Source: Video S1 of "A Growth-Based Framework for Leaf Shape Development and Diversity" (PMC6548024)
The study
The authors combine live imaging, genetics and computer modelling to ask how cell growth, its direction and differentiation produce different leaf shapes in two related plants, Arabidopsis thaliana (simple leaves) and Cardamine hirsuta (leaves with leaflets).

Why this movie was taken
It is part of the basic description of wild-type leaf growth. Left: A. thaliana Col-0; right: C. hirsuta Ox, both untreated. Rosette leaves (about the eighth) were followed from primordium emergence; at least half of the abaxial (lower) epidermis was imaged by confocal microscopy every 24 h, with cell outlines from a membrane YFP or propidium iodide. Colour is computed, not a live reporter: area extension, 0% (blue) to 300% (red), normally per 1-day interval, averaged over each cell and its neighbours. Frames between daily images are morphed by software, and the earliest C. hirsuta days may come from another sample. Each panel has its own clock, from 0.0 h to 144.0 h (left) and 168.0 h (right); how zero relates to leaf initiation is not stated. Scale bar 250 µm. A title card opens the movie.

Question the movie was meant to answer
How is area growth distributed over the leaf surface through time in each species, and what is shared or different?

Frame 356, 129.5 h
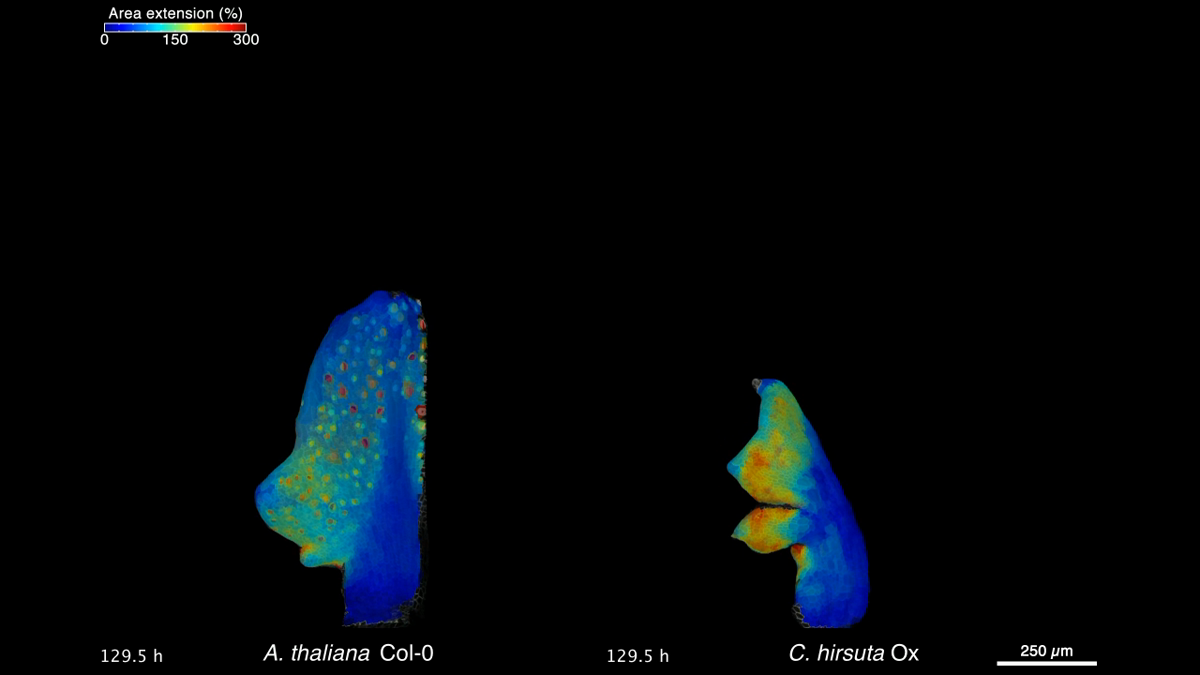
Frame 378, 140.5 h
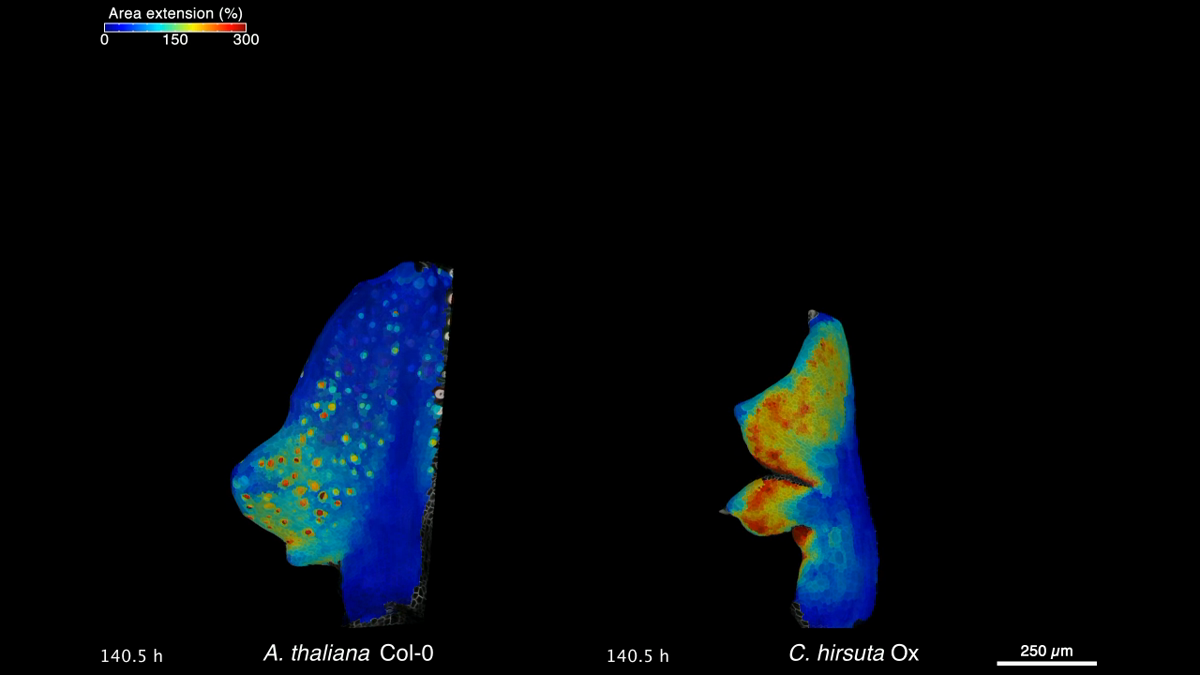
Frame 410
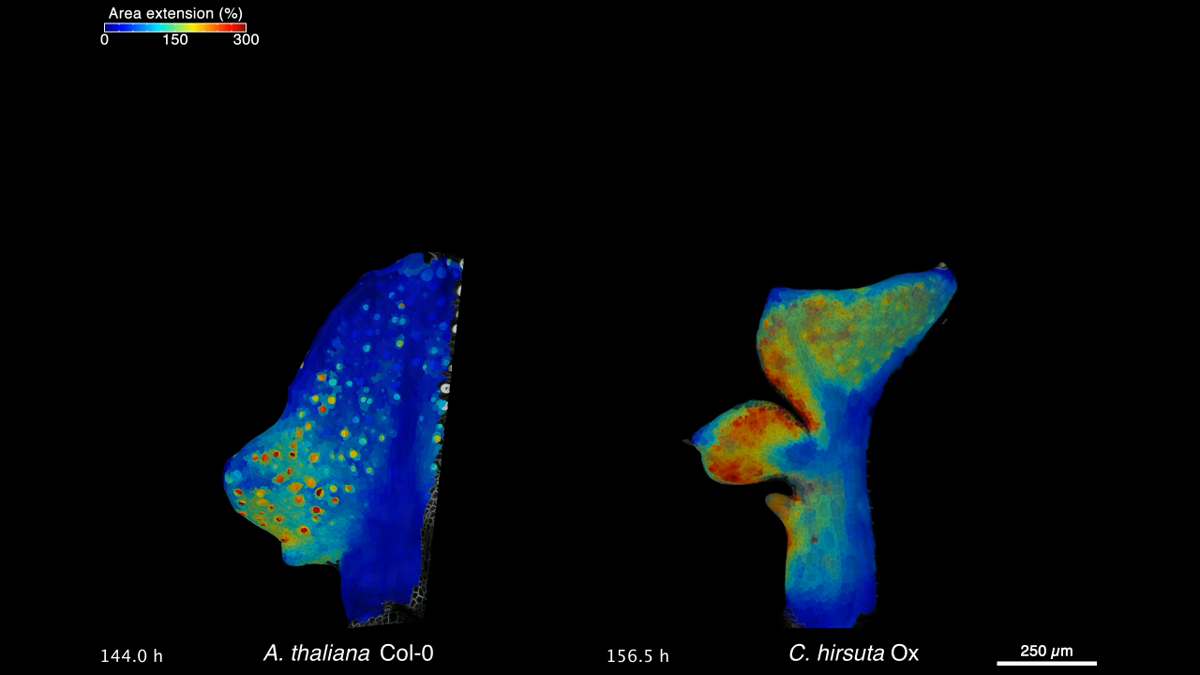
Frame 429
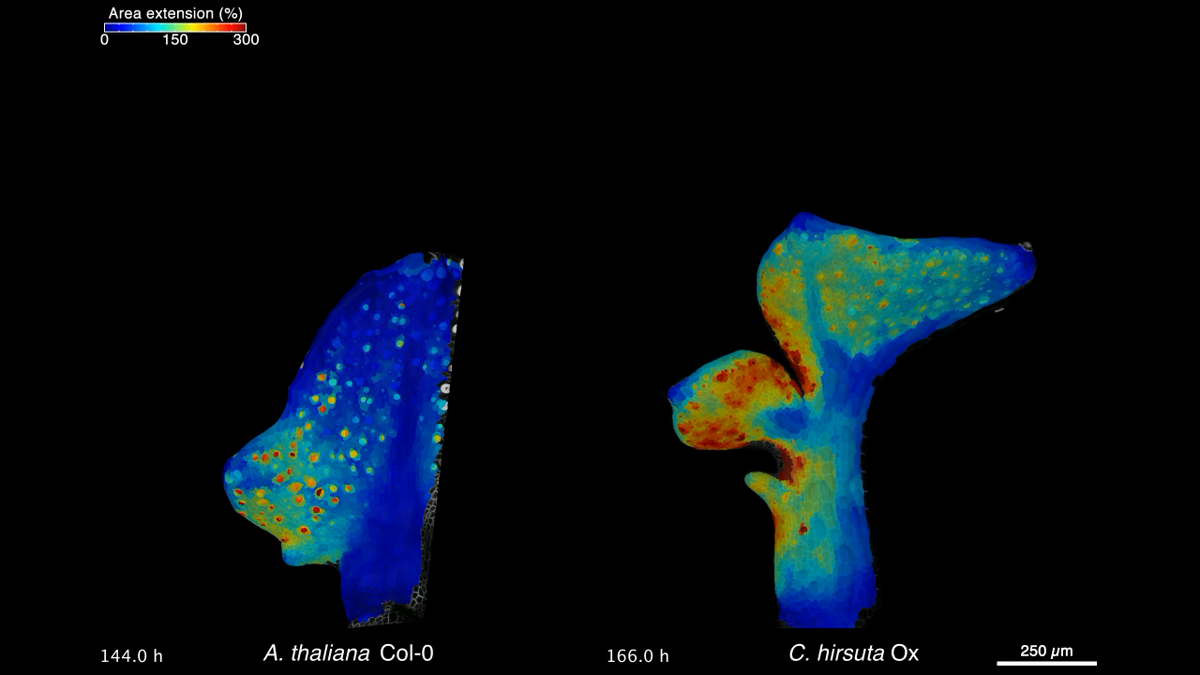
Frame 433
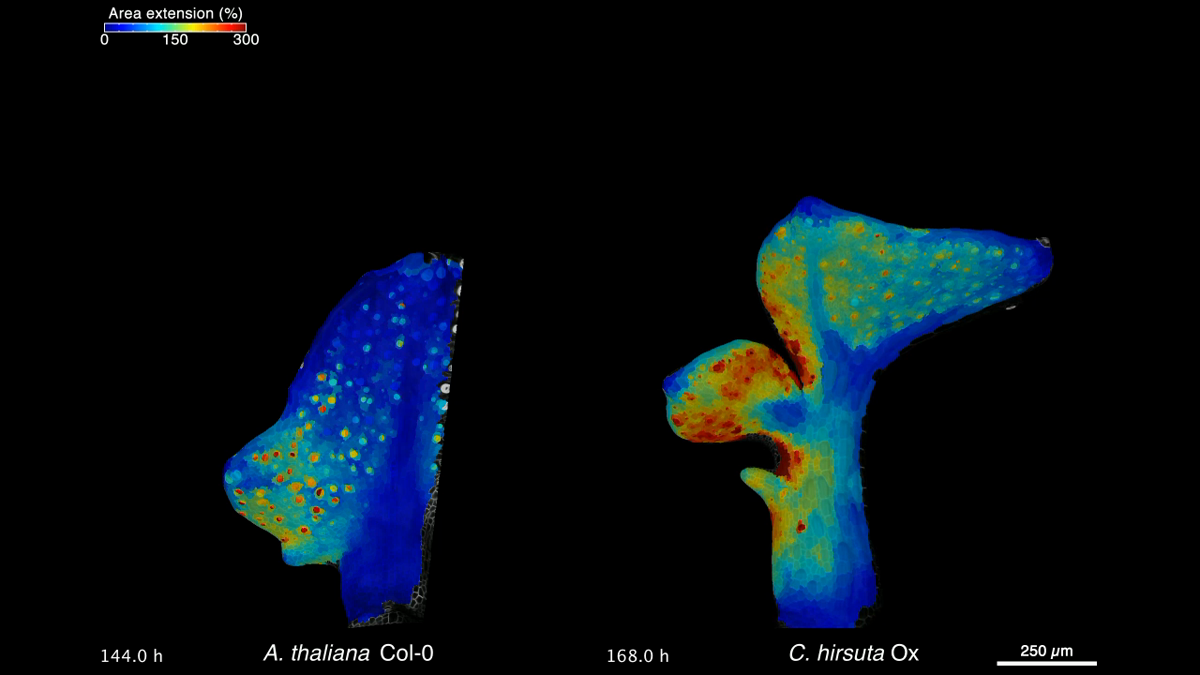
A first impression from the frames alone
Sinus margins become some of the fastest tissue in the late compound leaf. Seen: from about 142 h a band near the top of the scale lines the terminal-leaflet side of the cleft down to its inner end. By 162-168 h the rachis margin in the lower sinus also reaches about 250-300%, faster than the young outgrowth beside it. Established: CUC2 and RCO restrain growth at sinuses and between leaflets. Inference: that restraint may be an early phase that is later lifted or moved, so that sinus growth spaces leaflets and forms basal lobes. Alternatively, repression may sit in a strip too narrow or too hidden to be mapped. Margins here are steep and partly unmapped, so projection or segmentation error could raise the values.

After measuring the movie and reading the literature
One leaflet notch is fast on last day
In the one hairy bittercress leaf filmed, the edge of the lower notch between leaflets is among the fastest-growing tissue on the last day, and part of it had probably been slow the day before, whereas the fast edge of the upper notch is mainly the side of the end leaflet, which was already growing fast.

What could not be tested comes first. There is one leaf and one daily interval; no original meshes, no replicate wild-type leaf at 8 DAI, no side view and no CUC2 or RCO signal. Why the notch speeds up is therefore untested.

The bright margins are real in the map. On the last day (7-8 DAI growth) the lower-notch margin has a median of 250% and the basal edge of the terminal leaflet 258%, against 140% for the adjacent rachis, 164% for the young outgrowth and 119% for the whole leaf. Unsmoothed Figure 1D shows both. The lateral leaflet holds more of the fastest pixels, so these margins are among the fastest, not the fastest alone.

The two notches differ. The upper band is mainly terminal-leaflet flank, already 230% a day before. Tissue at the position the paper labels sinus stays between 130 and 170% on the last day in 5 of 5 placements. Against this, the innermost 15 pixels of the cleft rose from about 100-112% to 224% a day earlier.

The lower-notch box tracks back to 104% the day before and 61-76% earlier, and its stretch measured without colour is 241%. Cells there divided, and growth is lengthwise. Three results weaken this. The darkest outer strip was already 228%. When the paper's sinus patch is shifted by 4 pixels, growth rises in 5 of 5 placements but doubles in only 2. Stretch agrees with colour within 20% in 6 of 11 boxes and misses in 5. The outer strip also adjoins unmapped cells in a fold partly covered at day 7, so its growth may be inflated.

The likeliest reading is that part of the lower notch, slow until day 7, joins the rachis extension that separates leaflets. The source paper already says that sinus slowing lasts 3-7 DAI and that rachis extension follows at 7-8 DAI; its sinus plots stop at day 7, and its scheme places late RCO repression between leaflets. Left as new is only that this notch margin outpaces the rachis and outgrowth beside it. That may not be specific to notches: one rco leaf and one NPA-treated Cardamine leaf show fast late proximal margins without a leaflet notch there.

Verdict: observation partly confirmed. Restraint followed by release is plausible for one of two notches in one leaf and not shown for the other; lifting of CUC or RCO repression is inference. Seven main or supplementary figures were not opened. The deciding test is 7-8 DAI lineage growth of the Figure 1P sinus cells in the other wild-type series.

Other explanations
A. Fold artefact: area under-measured at 7 DAI inflates 7-8 DAI growth. For: darkest values adjoin unmapped cells, and the outer strip's 2D stretch (389%) exceeds its colour (262%), as unfolding would give. Against: the inner part is 231% on open tissue with 191% stretch, and cells divided. Not testable without side views or meshes. Probability 0.3 for most of the excess.
B. General late growth of the proximal margin, not a notch property. For: chrco, NPA C. hirsuta, wild-type margin below the outgrowth 196%. Against: the notch exceeds that margin by about 50 points. Probability 0.5 as part of the cause; compatible with (2).
C. Red tissue is the base of the formerly red outgrowth. For: outer strip tracks to 228% beside the 262% outgrowth; a 4-px shift gives 228%. Against: the inner part tracks to 93%, and the outgrowth itself slowed to 164%. Probability 0.35 for the outer strip, 0.15 for all of it.
D. Smoothing or morph artefact. Against: unsmoothed Fig 1D at 8 DAI. Probability below 0.05 for the final pattern; timing within the day is only a cross-fade.

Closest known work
Nearest: PMC6548024 (source, opened). Same map, sinus slowing limited to 3-7 DAI, rachis extension at 7-8 DAI. Left as new: only the number and place, i.e. that in this one leaf the lower-notch margin exceeds the adjacent rachis (250 v 140%) and outgrowth (164%).
PMC6363235 (opened, selected passages): in Arabidopsis a CUC2 pulse starts teeth and outgrowth continues after CUC2 is gone. Same: boundary cue can be transient. Differs: tooth outgrowth with sinus angle still sharpening, no fast sinus.
PMC11214078 (opened, selected passages): ChCUC1 locally represses growth and patterns leaflets in C. hirsuta. Differs: early margin patterning, no late release in the passages read.
PMC7586739 and PMC12165315: search abstracts only, not opened; rachis curvature, and RCO lobes.

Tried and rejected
One explanation for both notches: rejected, the main tracks diverge, though the inner end of the upper cleft is a partial exception. Smoothing artefact: rejected. Timing within the last day: not usable, cross-fade. 2D stretch as a check: agrees in 6 of 11 boxes, so supportive only, and not used at free outlines. mmc3 and mmc6 as replicates: no untreated wild-type C. hirsuta. CUC2/RCO in the same leaves: not available; Fig 4U is a still reporter image.

